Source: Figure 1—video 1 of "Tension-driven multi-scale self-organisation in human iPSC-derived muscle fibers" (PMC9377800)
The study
The authors differentiate human induced pluripotent stem cells into myogenic precursors, replate them on flat Matrigel-coated dishes with no patterned guidance or attachment cues, switch them to differentiation medium, and follow how muscle cells take shape from the scale of the tissue down to the sarcomere.

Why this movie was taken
It is part of the basic description of the culture, giving a live view of individual cells alongside a fixed time course. It is phase contrast, so there is no fluorescent marker; the cells are probably the untagged NCRM-1 line, but this is not stated for this movie. No drug or genetic perturbation is described beyond the standard differentiation medium. The day of culture is not given. The file holds two sequences shown one after the other, 4.5 h and 24 h long, one frame every 30 min; the printed clock appears to restart for the second. Text printed on the frames introduces a sequence. Many images in the file are repeats. Scale bar 100 µm.

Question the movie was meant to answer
How do individual cells in the culture change in shape, position and relation to their neighbours over hours?

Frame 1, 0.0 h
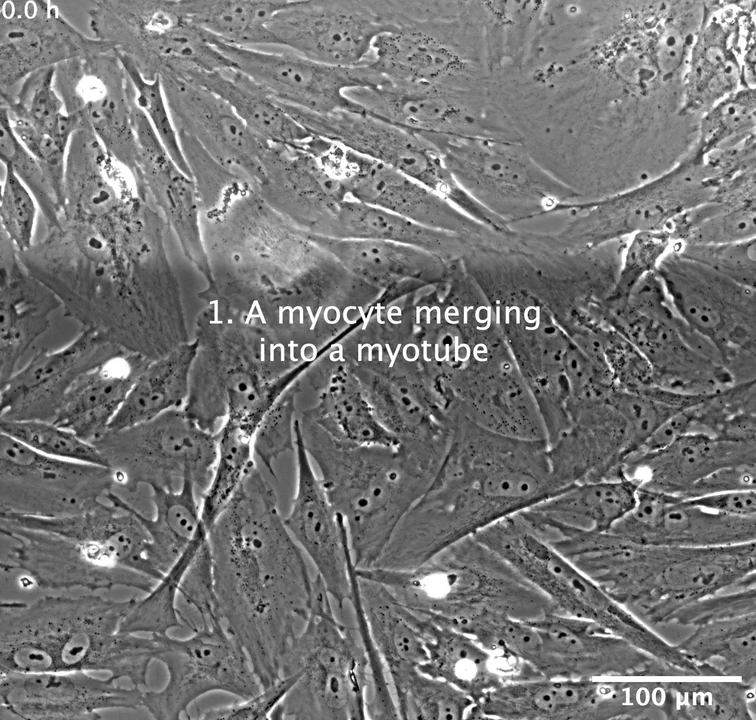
Human myogenic precursors derived from iPSCs are turning into muscle on a flat, unpatterned Matrigel surface, so any order must come from the cells themselves. From other work, committed precursors leave the cell cycle, become elongated myocytes, adhere through cadherins, and fuse using the membrane proteins Myomaker and Myomerger, also called Myomixer (PMC9151691). Fusion pools their cytoplasm and nuclei in a multinucleate myotube, which later assembles sarcomeres.

At this moment the culture is mixed and nearly confluent. Broad, thin cells with oval nuclei and dense nucleoli carpet the dish; they are probably undifferentiated precursors or non-muscle cells. Among them lie slender, thicker, phase-dark cells tens to hundreds of micrometres long, the likely myocytes and myotubes. One long cell arcs through the centre and widens around its nuclear region. A straight spindle near the scale bar holds a row of dark bodies, but these look like nucleoli of one or two elongated nuclei, so it is not clearly multinucleate. Alignment is only local, with neighbouring groups pointing in different directions. The few rounded, highly refractile cells could be dying, detaching or dividing.

The authors' caption announces a myocyte merging into a myotube, but no fusion can be seen yet. Phase contrast does not report membrane continuity, so the evidence to watch for is lasting contact, loss of the boundary between two cells, and shared movement of their contents.

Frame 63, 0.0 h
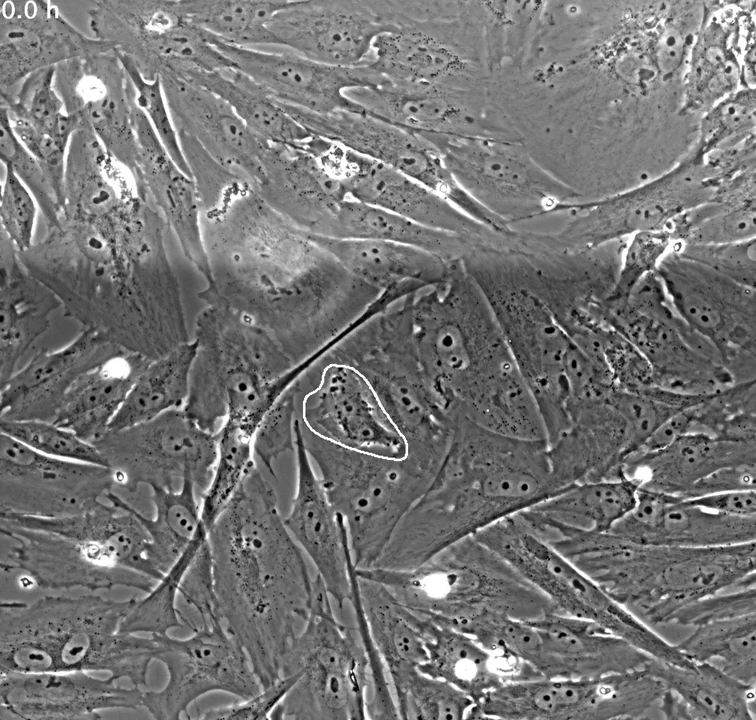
The culture has not changed, because this is the same moment. What is new is that the authors have outlined one cell, presumably the myocyte named in their caption. It is a compact, wedge-shaped cell roughly 70–80 µm long, with dark granules, prominent nucleolus-like bodies and a refractile lower margin, which suggests that it is thicker there than the flat cells around it. My first note tied myocytes too closely to a slender, phase-dark shape: if this is the myocyte, a cell can be ready to fuse while still short and irregular.

Its upper end lies about 20 µm from the long cell arcing through the centre, a plausible myotube partner, but the two remain visibly separate. Before any fusion, the myocyte would probably have to crawl or extend a protrusion to make contact, using actin-driven motility and then cadherin adhesion. Phase contrast cannot show whether it already makes Myomaker or Myomerger.

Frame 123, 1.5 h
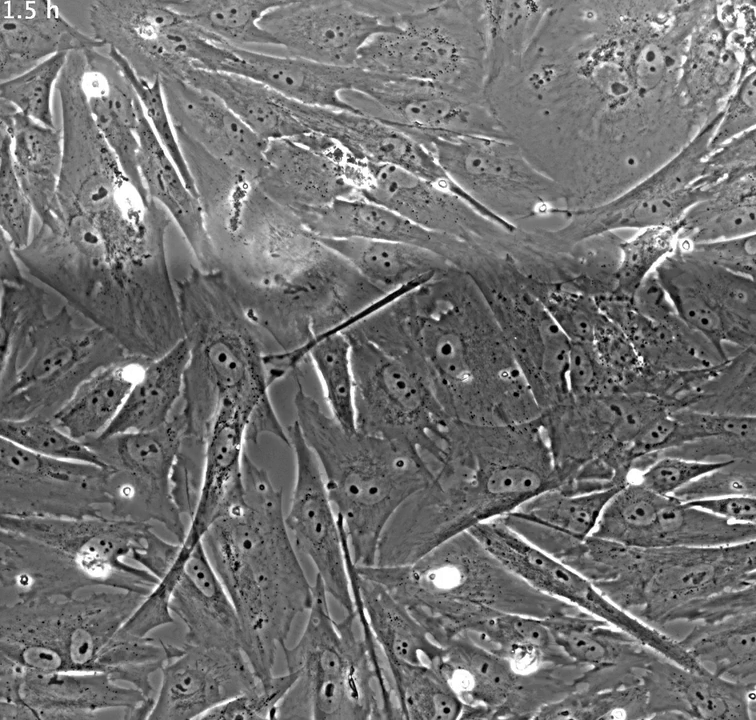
The outlined myocyte is pulling in its flat margins and becoming a spindle, while its upper end reaches the slender, phase-dark process beside it. Most of the reshaping takes about an hour: at 0.5 h the cell has narrowed, with ragged, refractile edges that look like withdrawing adhesions, and by 1.0 h it is smooth, thick and about half its former width. Actomyosin contraction combined with loss of lateral adhesions would probably do this. The tip meets the process's flank by 1.0 h, and by 1.5 h it abuts it broadly, perhaps with a thin margin slipping past. Its sides remain sharply outlined, so this is contact, not demonstrated fusion.

That partner is changing too. Its lower end thins against the granular body below, in which one nucleus with about three nucleoli is clear, then ends in a small splayed foot with a visible boundary. What I called one long arcing cell is therefore either two abutting cells or one cell pulling apart. No nucleus is visible in the slender part, so it could be an arm pinching off the granular cell. Contacts here are evidently remodelled within hours, so touching alone does not commit cells to fuse.

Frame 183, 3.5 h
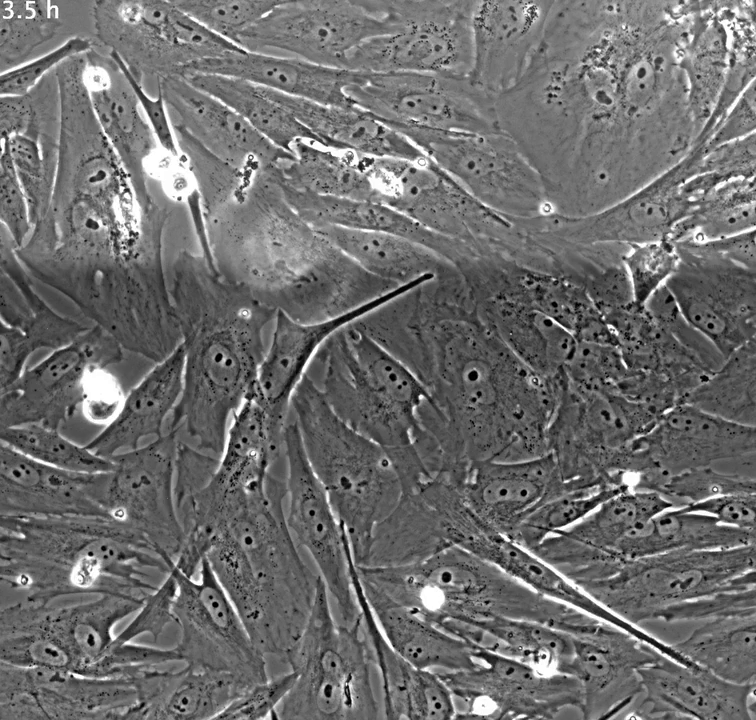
The myocyte now appears to have merged with its slender partner, probably by fusion between 2.5 and 3.5 h. It first shortens and works itself across the process: one corner shows on the far side by 2.0 h, and at 2.5 h the whole body straddles it, with dark granules crowding along ragged margins as if adhesions were being torn loose. By 3.0 h the body has slid to the process's lower end, in line with it and beside the granular cell, with only a ragged trailing edge behind. By 3.5 h a smooth outline runs from this body into the straight dark process, with no boundary visible between them. Membrane fusion followed by cortical tension rounding off the joint would explain this, but close overlap would look similar. I can clearly count only one nucleus there, probably the myocyte's own since none was visible in the process, so pooled nuclei are not shown. The granular cell remains separately outlined where they touch.

Two other cells round up fully by 3.0 h, one beside another slender process further up and one beside a refractile sphere. By 3.5 h the first is two refractile spheres and the second is two-lobed, suggesting division, though apoptotic blebbing is possible.

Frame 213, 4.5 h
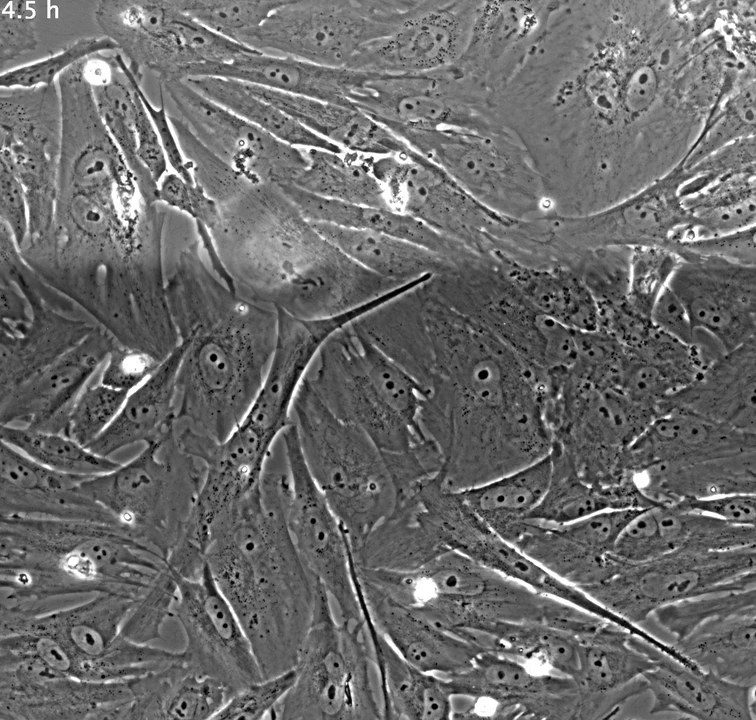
The myocyte–process unit now appears to have joined the granular cell below, making one longer cell. At 3.5 h their contact was marked by a ragged, refractile edge. By 4.0 h that edge has shortened, and by 4.5 h both flanks are smooth. The unit's nucleus moves about 20 µm toward the granular cell within the hour and ends almost end to end with that cell's nucleus across the former junction. The row of dark bodies there is nucleoli, two or three per nucleus, so I can count two nuclei and not more. Membrane fusion, followed by cytoplasmic mixing, motor-driven movement of nuclei and cortical tension smoothing the outline, would explain this. Tight overlap is still possible, because phase contrast cannot prove that the cytoplasm is shared.

The granular cell I kept separate is therefore probably the caption's myotube, though only one nucleus is clear in it. The slender process may be its former arm or one part of a multi-step merger.

The two refractile spheres further up have flattened into adherent, granular cells by 4.0 h, and the two-lobed cell has become two granular cells with a sharp boundary between them by 4.5 h. Rapid respreading favours division over apoptosis, so proliferating cells probably persist beside fusing ones.

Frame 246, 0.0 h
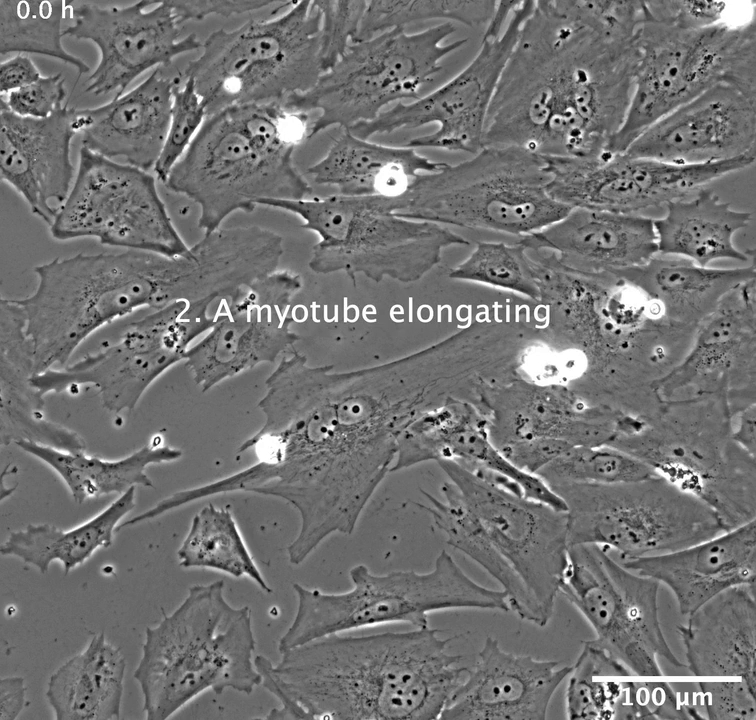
This is a new field with its own clock, so the differences from the last frame are not changes over time. These cells are less crowded than those in the first sequence. Most are broad and flat, with ruffled or spiky margins facing bare Matrigel, as expected of precursors spreading and crawling by actin-driven protrusion. Few are slender and phase-dark, which fits an earlier or sparser stage, though the culture day is not given. Alignment is weak, so neighbours offer little continuous guidance.

The caption promises an elongating myotube but does not identify it. One candidate is the thick, granular, tapering cell below the centre; another is the large flat cell beside it, with two adjacent nuclei and a long tail. Two nuclei could mean fusion, overlap or failed cytokinesis. Elongation could come from tip protrusion, narrowing of a spread body, or fusion of cells at the ends. Tracking length, width and nuclei should help separate these.

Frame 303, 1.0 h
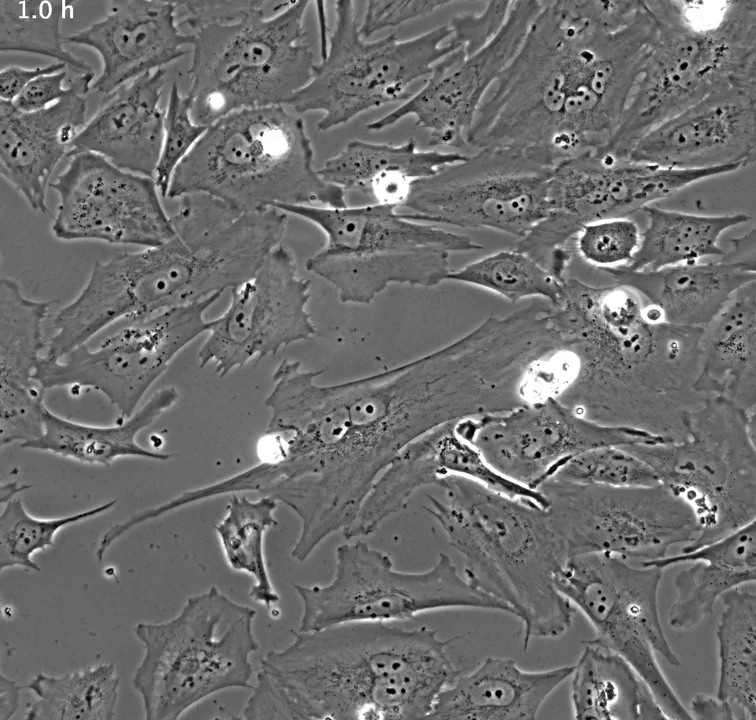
The outlined cell, presumably the authors' myotube, first contracts instead of elongating. It is the thick, granular candidate I named, not the flat cell with two nuclei. Over an hour it goes from about 120 µm to roughly 80–90 µm: its broad end draws in to a dense body with a small knob, its tapered tip retreats about 10 µm, and its edges turn smooth and refractile. Actomyosin contraction with loss of adhesions at the broad end would probably do this, as in the myocyte of the first sequence. A thin sheet reaching from this end over previously bare matrix could be its own lamella or an underlying neighbour's, so the shortening is approximate. No nuclei can be counted in it, so its multinucleate state rests on the caption.

The neighbour alongside is tapering into a tailed cell too, but their boundary stays sharp, with no sign of fusion. Further up, a flat cell has rounded on retraction fibres, probably entering mitosis, though detachment is possible.

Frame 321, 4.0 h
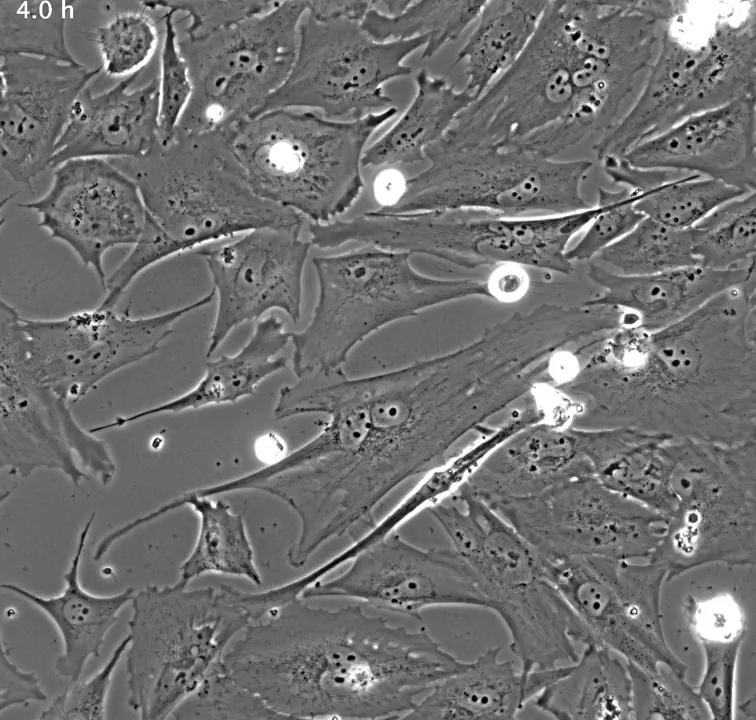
The outlined cell has repolarised: it abandons its old axis and stretches along a new one, becoming a slender, phase-dark fibre roughly 240 µm long. By 2.0 h it is three-pronged, with two new arms growing in opposite directions while the original tapered tip persists. That tip then withdraws, leaving ragged edges at 2.5 h, and by 3.0 h only the new arms remain. They keep extending until about 3.5 h, then change less.

Actin-driven protrusion at two ends, combined with adhesion loss and actomyosin retraction of the third, would explain this; microtubules probably stabilise the winning arms, since other myoblasts fail to elongate when their microtubule ends are poorly controlled (PMC1971230). No other cell visibly joins it, so fusion is not needed. It settles alongside the large binucleate cell's margin, suggesting guidance by a neighbour. The sheet I hesitated over was probably its own lamella, since an arm forms along it, so the earlier contraction was less complete than I described.

The rounded cell further up was in mitosis: it shows a metaphase-like bar at 1.5 h, splits by 2.0 h and leaves two spreading daughters by 2.5–3.0 h. At 4.0 h a cell beside it is freshly rounded.

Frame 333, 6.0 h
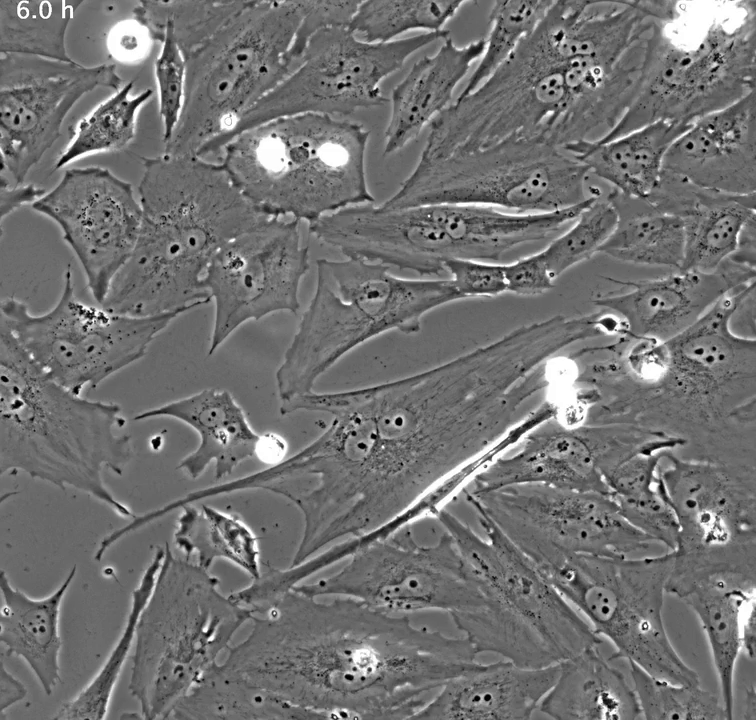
The outlined myotube holds its new axis while reshaping its interior. Its granular central swelling at 4.0 h slims into a more even fibre, with little net change in overall length, and its lower end broadens into a flat foot by 6.0 h. Redistribution of cytoplasm, or internal transport under cortical tension, would explain this; the anchored ends probably resist shortening. No cell visibly joins it, so again fusion is not needed.

Nearby, a rounded cell divides: it splits in two at 4.5 h, the daughters spread end to end by 5.0–5.5 h, and a bright dot, probably the midbody, persists between them at 6.0 h. Proliferation therefore continues beside an established fibre, and touching cells in a row need not be fusing.

Above them, a cell with clustered nuclei abruptly withdraws its long, thin process between 5.0 and 5.5 h, so extensions remain reversible. Another flat cell draws a refractile body toward its nucleus, perhaps by retrograde actin flow or engulfment.

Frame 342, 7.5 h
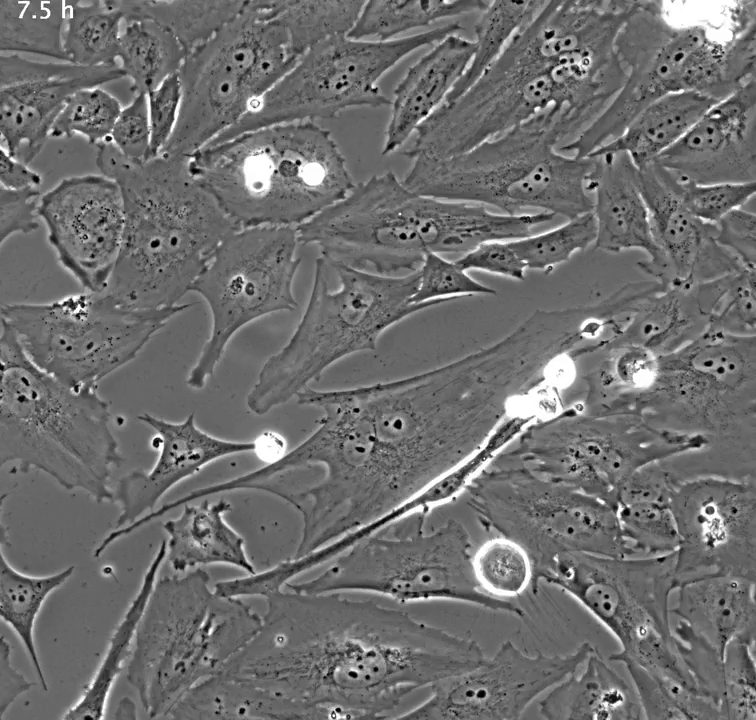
The outlined myotube keeps its two-ended axis while continuing to move cytoplasm inside it. It is thin at 6.5 h, but a granular swelling reappears midway along the shaft by 7.0 h and remains at 7.5 h, when the fibre also curves gently. The slimming I described was therefore reversible; a nucleus or local contraction could produce the bulge, but neither can be resolved. The lower foot advances slightly, so tip protrusion probably continues, and no cell visibly joins.

Around it, precursors keep cycling. In the upper corner, a rounded cell elongates at 6.5 h and leaves two flat cells by 7.0 h, while its spindle-shaped neighbour rounds at 6.5 h, splits by 7.0 h and respreads as two small cells by 7.5 h. Beside the fibre, another cell retracts and rounds, leaving retraction fibres, probably entering mitosis. The earlier daughters pull apart and taper, supporting my point that cells in a row need not be fusing.

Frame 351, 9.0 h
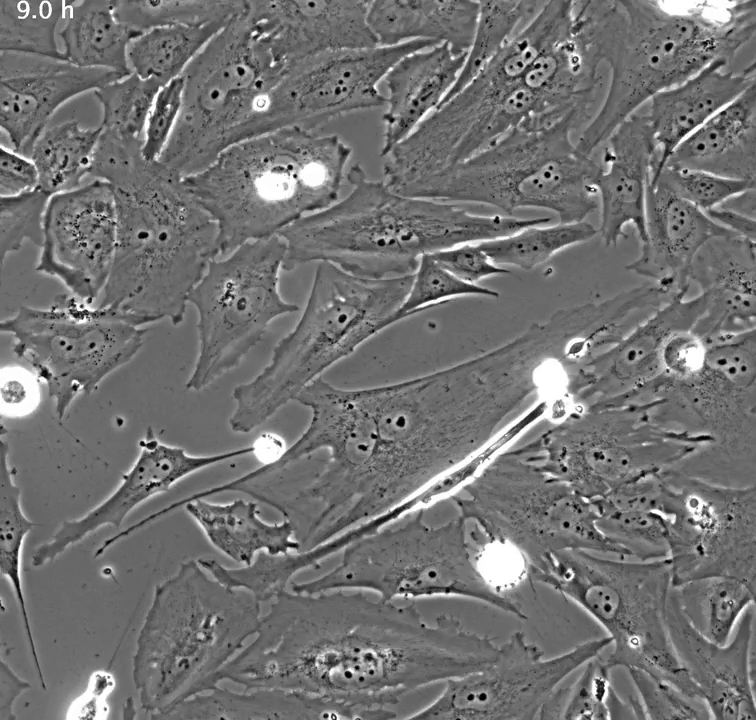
The outlined myotube straightens and becomes a smoother, more even fibre without changing its axis. The angular bulge and curve of 7.5 h ease by 8.5 h, and at 9.0 h its upper shaft is nearly straight, with strong refractile edges suggesting a thicker, rounder profile. Actomyosin tension between anchored ends, with cytoplasm spreading along the shaft, probably explains this. Its lower foot broadens. Refractile spheres stay crowded at the upper end, but phase contrast gives no evidence that any fuse.

A nearby unfused cell also becomes bipolar: its stellate outline narrows as one arm extends steadily away from the sphere on its opposite tip. Such repolarisation therefore does not identify a myotube. In contrast, the spindle below collapses after 8.0 h, leaving a thin retraction fibre.

At the field edge, a broad cell rounds within about an hour, probably for mitosis. The round cell beside the fibre has not divided by 9.0 h; it becomes smaller, brighter and knobbly, so my mitotic reading is less secure, and apoptotic blebbing is possible.

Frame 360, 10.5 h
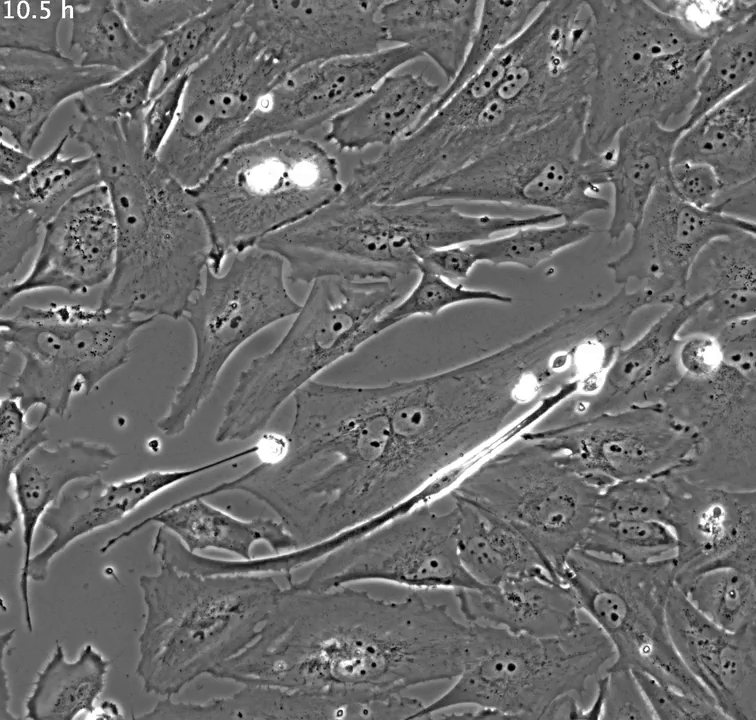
The outlined myotube is now lengthening at both ends, mostly by turning its fan-like lower foot into a slender, phase-dark extension. This end advances and curls along neighbouring flat cells by 10.5 h. The upper tip probes past the refractile spheres at 9.5 h, then draws partly back, but the shaft still ends further forward than at 9.0 h. Together these add roughly a fifth to its length. Actin-driven tip advance, with microtubules and cortical tension consolidating the flat foot into fibre, would explain this. No cell visibly joins, so growth by fusion is not needed.

The round cell beside the fibre did divide: by 9.5 h two granular cells lie where it was, and by 10.5 h both are flat with visible nucleoli. This reverses my apoptosis suspicion; the bright, knobbly stage was probably late mitosis. The broad cell that rounded at the field edge divides as well, lying as two granular bodies by 10.0 h, so its rounding was mitotic. The collapsed spindle below also respreads as a ragged flat cell, so its collapse was reversible, perhaps mitotic rounding, though a sister is not clearly resolved.

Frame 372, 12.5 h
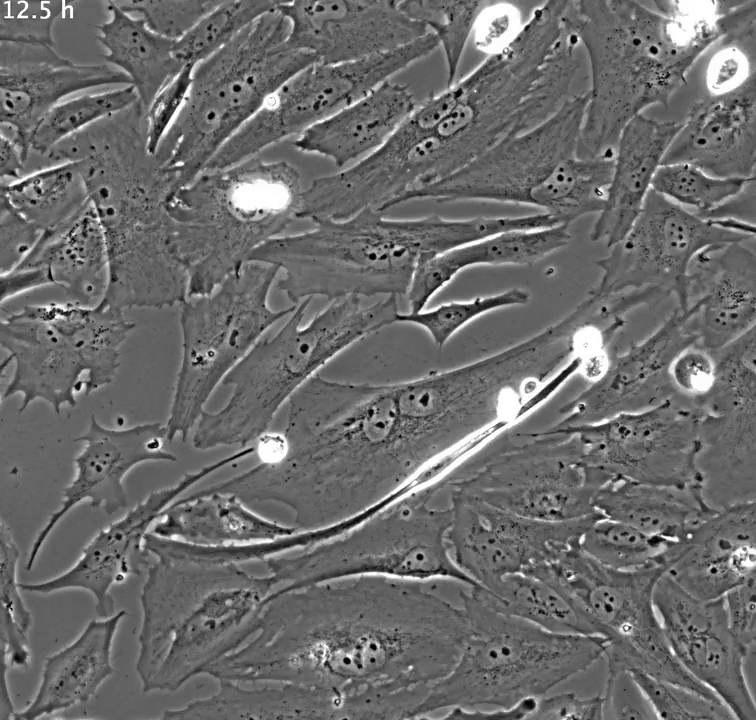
The outlined myotube's growth has slowed to a small advance of its upper end, while its lower end stays nearly in place. Instead the shaft straightens and its strongly refractile stretch spreads toward the spheres, so tension between anchored ends probably now dominates over tip protrusion. No cell visibly joins it.

The neighbour tethered to a sphere steadily shifts its nucleus and body away, drawing out its trailing process until the body lies close to the fibre's lower tip. Their boundary persists, so this is at most a possible contact.

Further up, a broad flat cell carries three clustered nuclei along together by several nuclear diameters. This shared movement supports one multinucleate cell, by fusion or failed divisions, and shows that having several nuclei does not itself impose a fibre shape.

Between the flat cells, a small stellate cell pushes a new arm across the gap; its concave edges suggest contractility between adhesions. Two cells near the upper margin narrow, then round within about half an hour, probably entering mitosis.

